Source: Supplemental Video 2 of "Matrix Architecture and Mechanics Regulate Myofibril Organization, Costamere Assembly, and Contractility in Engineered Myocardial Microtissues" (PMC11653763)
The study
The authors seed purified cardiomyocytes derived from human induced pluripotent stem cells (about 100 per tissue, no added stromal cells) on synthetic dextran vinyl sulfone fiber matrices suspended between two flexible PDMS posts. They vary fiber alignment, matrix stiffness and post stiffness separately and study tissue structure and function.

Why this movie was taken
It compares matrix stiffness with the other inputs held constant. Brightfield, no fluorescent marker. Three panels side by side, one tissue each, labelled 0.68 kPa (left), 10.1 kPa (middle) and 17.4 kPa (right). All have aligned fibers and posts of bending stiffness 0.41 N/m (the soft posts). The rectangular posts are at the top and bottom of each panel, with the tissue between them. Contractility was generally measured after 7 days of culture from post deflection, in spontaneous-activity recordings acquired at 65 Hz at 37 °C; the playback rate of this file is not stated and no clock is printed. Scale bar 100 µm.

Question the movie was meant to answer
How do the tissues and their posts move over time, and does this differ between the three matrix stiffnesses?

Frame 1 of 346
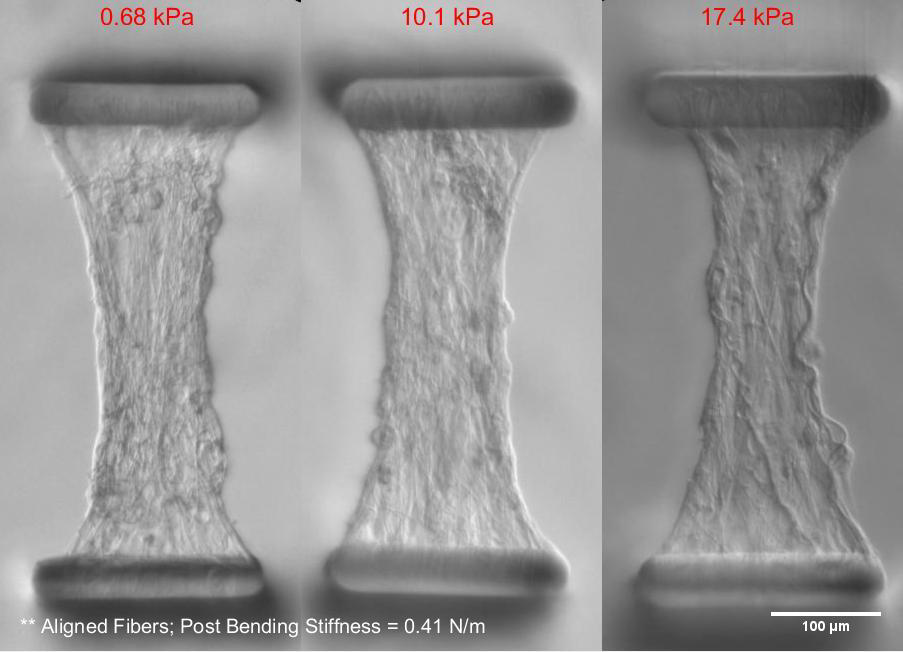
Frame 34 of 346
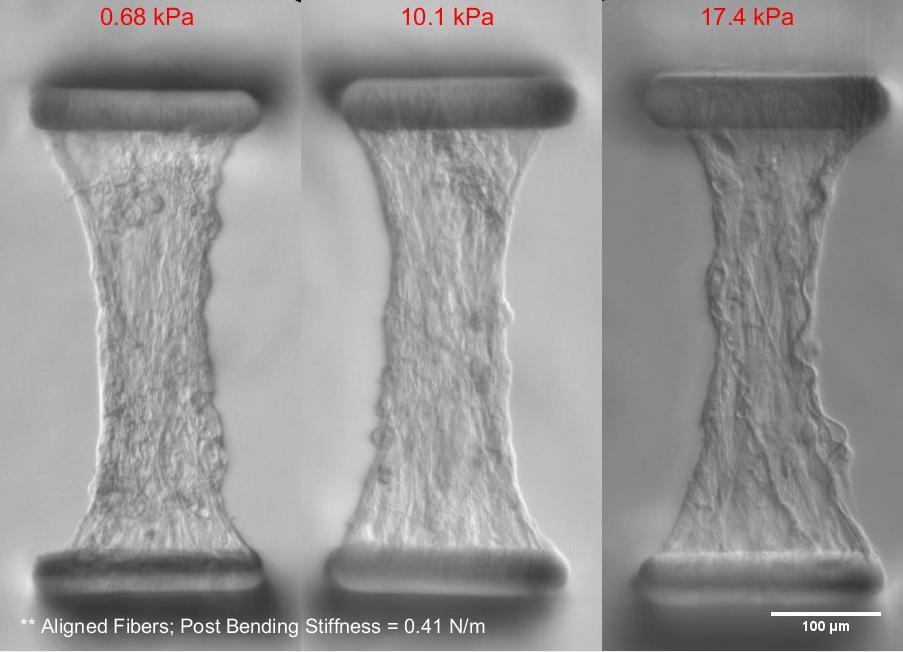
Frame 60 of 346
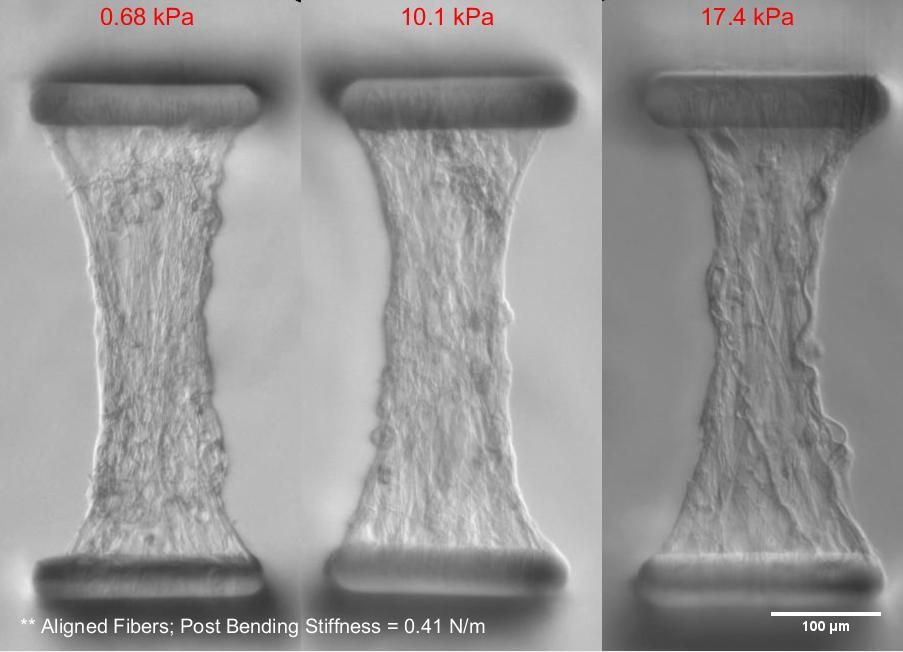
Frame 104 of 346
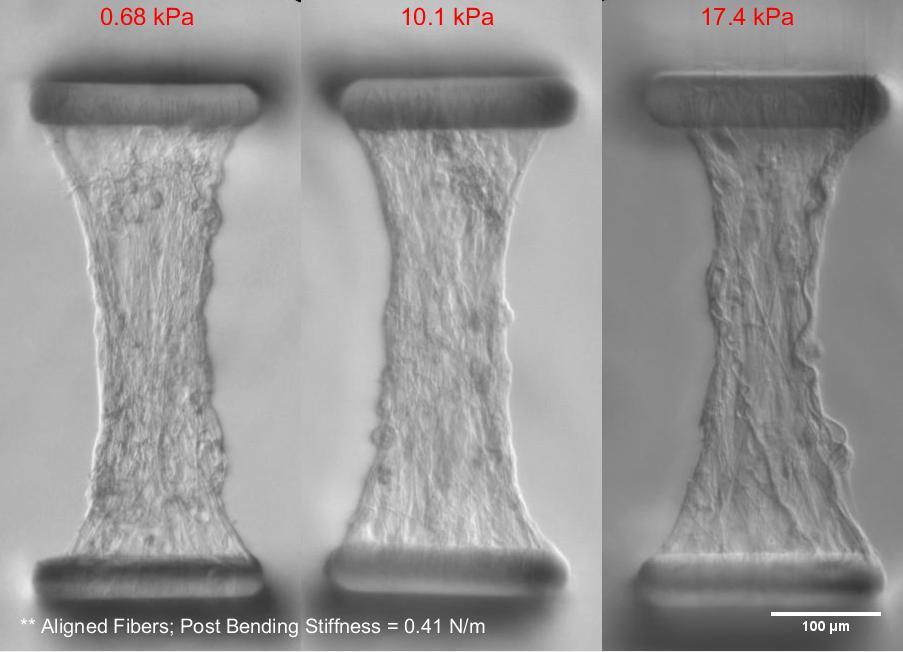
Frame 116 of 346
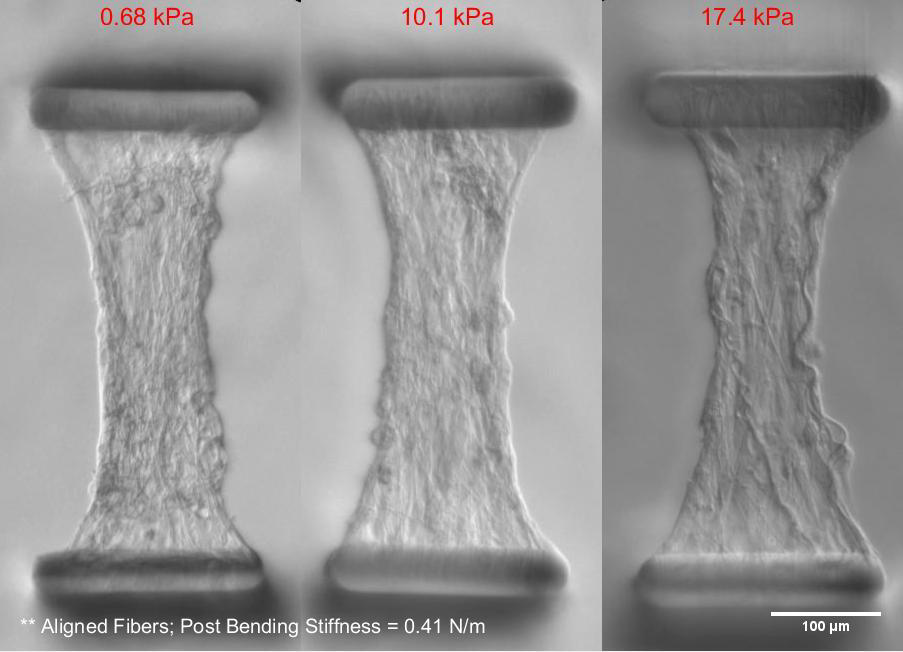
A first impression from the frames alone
The three peak excursions fit one constant cell force with a parallel matrix spring, but that spring may be too stiff for the mat alone. Mean peak excursions are about 9, 4.3 and 3 µm per post (notes). Suppose active force is equal in all tissues and each post deflects x, so F = kp·x + 2·km·x, with kp = 0.41 N/m and km proportional to matrix modulus. Fitting the two softer tissues gives F near 4 µN and km near 0.026 N/m per kPa, and predicts about 3.05 µm for the third tissue, against 3 µm seen. So no difference in cell strength is needed. However, km at 17.4 kPa is then about 0.45 N/m. With a tissue roughly 380 µm long (by eye from the scale bar), a uniform strip of that modulus would need a cross-section near 10,000 µm², or tens of micrometres to about 100 µm thick at the visible width. If the mat is thinner and 17.4 kPa is its bulk modulus, the fibers alone cannot explain the threefold fall. Cell-borne passive stiffness, better cell-fiber coupling or weaker myosin activation on stiff fibers would then have to contribute. With three tissues and two fitted values, the agreement could be chance.

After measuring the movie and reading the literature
Stiffer fibers alone probably don't weaken the beat
In one tissue per stiffness, heart microtissues on stiffer fiber mats pull their posts less; a constant cell force working against a stiffer mat can be fitted to this, but a rough estimate makes the mat a few to about ten times too soft for that, and the paper's own model already attributes part of the fall to weaker cells.

What was not tested comes first: no one here, and nothing found in the paper, measured the passive stiffness of these tissues while they shorten. The cause is therefore inferred.

Three beating heart microtissues, one per fiber stiffness, pull their posts inward by 8.5, 3.9 and 3.2 µm at 0.68, 10.1 and 17.4 kPa. The ordering is clear; the sizes carry 10-20% error, because posts change appearance as they bend.

The first reader proposed one active cell force opposed by the posts and by a mat spring proportional to modulus. Its arithmetic is correct. With measured excursions the predicted third value misses by -14%, +1% or -10%, depending on whether whole, top or bottom posts are used. The 2% agreement is thus not a firm result. Published group means, read by eye from Fig 2b, do follow the curve for aligned and for random fibers, which is the best evidence for it, though two parameters fit three falling points.

Single tissues in other movies do not follow it: 0 of 3 comparisons. The stiffest random tissue in S3 moves more than predicted; on stiff posts the S4 tissue moves about half as much as predicted and the S5 tissue about 1.4 times as much. With one tissue each, and wide variation, this limits the claim without refuting it for averages.

A simple budget suggests that the mat spring is too weak. Force and stress in the paper imply a cross-section near 1,050 µm², and tissue thickness is about 15 µm. At 17.4 kPa such a strip has an axial stiffness near 0.05 N/m, or 0.13 N/m at the full post width; the fit requires 0.33-0.56, a gap of 2.5-12 times. Against this, the paper's own model implies about 0.15 N/m in the same terms, so the lower strip value is probably too small. The area used for the published modulus is not stated in the Methods I read.

The paper has already asked the question. It warns that small post deflection on rigid matrices can mislead, and its finite-element models put post force at about 39% and active stress at about 66% of the soft value. It concludes that both matrix and cells contribute and leaves the split open. Rat cardiomyocytes detached from stiff gels also shorten less (PMC5509860).

Best reading: a mixed cause, about 70%. Only the rough budget is absent from what I read; Fig 3 and the supplementary figures were not seen. Stretching cell-free mats and myosin-blocked tissues at each modulus, including below rest length, would settle it.

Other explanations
1. Constant active force, mat spring only (about 12%). For: fits Fig 2b means, aligned and random, and Fig 2g shows no significant force change between posts for aligned tissues. Against: spring budget; paper's model; single tissues. S3: two softer random tissues (4.28, 3.09 µm) predict 2.5 µm (by hand), 3.4-4.1 tracked. S4: soft-post tissue (10.4 µm) predicts about 3.7 on 1.2 N/m posts, 1.83 tracked. S5: 4.48 µm predicts about 1.6, 2.27 tracked (predictions by hand). Fig 2g random force rises on stiff posts (about 1.75 to 3.2 µN by eye), contrary to one force for random mats. Weak because one tissue per condition and post stiffness varies widely (Fig 1h). 
2. Constant force plus cell-borne passive stiffness that scales with the mat (about 10%). Would close the gap; no passive measurement exists. 
3. Tissue variation only (about 3% for the trend). Fig 2b spans about 1.9-4.5 µN at 0.68 kPa; ten soft tissues in S1 gave 7.6-15 µm, with poor tracking (NCC down to 0.55). Against: group fall significant, n ≥ 11. 
4. Beat-rate-dependent force (about 4%). The stiffest tissue beats fastest; spontaneous beating cannot separate this. 
5. Tracking or splicing artefact (under 1% for the trend). Both posts move inward each beat; peak frames of successive beats differ by 1.43-1.48 grey levels, near the 1.40 of adjacent rest frames, so they are not exact copies.

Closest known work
Nearest: PMC11653763 (source, opened). Same tissues and same question; separates matrix mechanics from active stress by FEM. Left as new: only the simple spring budget, which is an estimate. 
PMC5509860 (opened at passages): adult rat cardiomyocytes cultured on stiff gels and then detached shorten less, with altered calcium but no significant change in maximal myofilament force. Same: separates passive resistance from cell adaptation. Differs: single adult cells on 2D gels. 
PMC5437129 (opened at passages): more collagen had little effect on cardiac microtissue force. Differs: collagen content, with fibroblasts. 
PMC5037370 (abstract only): smooth-muscle microtissues on cantilevers, cell lysis to isolate the matrix; precedent for the proposed test. 
PMC10634701 (preprint of the source): not in the open collection. Companion model paper (ref 67, Jilberto et al.): searched, not found.

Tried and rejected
S3 bottom posts first gave about 0.2-0.35 µm because the template overlapped static text; moved regions give 3.5 and 2.5 µm. The S3 0.68 kPa tissue and S5 0.41 N/m tissue are the same recording (trace r 0.99998), counted once. 
Correction to my first draft: a power law through the two softer tissues predicts 3.33 µm for whole posts (3.18 seen), better than the spring there, but by hand it is about +20% for top posts, +10% for bottom posts and +20% for Fig 2b means, so the spring does as well or better in those three. An exponential predicts 2.12 µm and is poor. 
S9 (isoproterenol) and calcium movies not opened: neither measures passive stiffness.

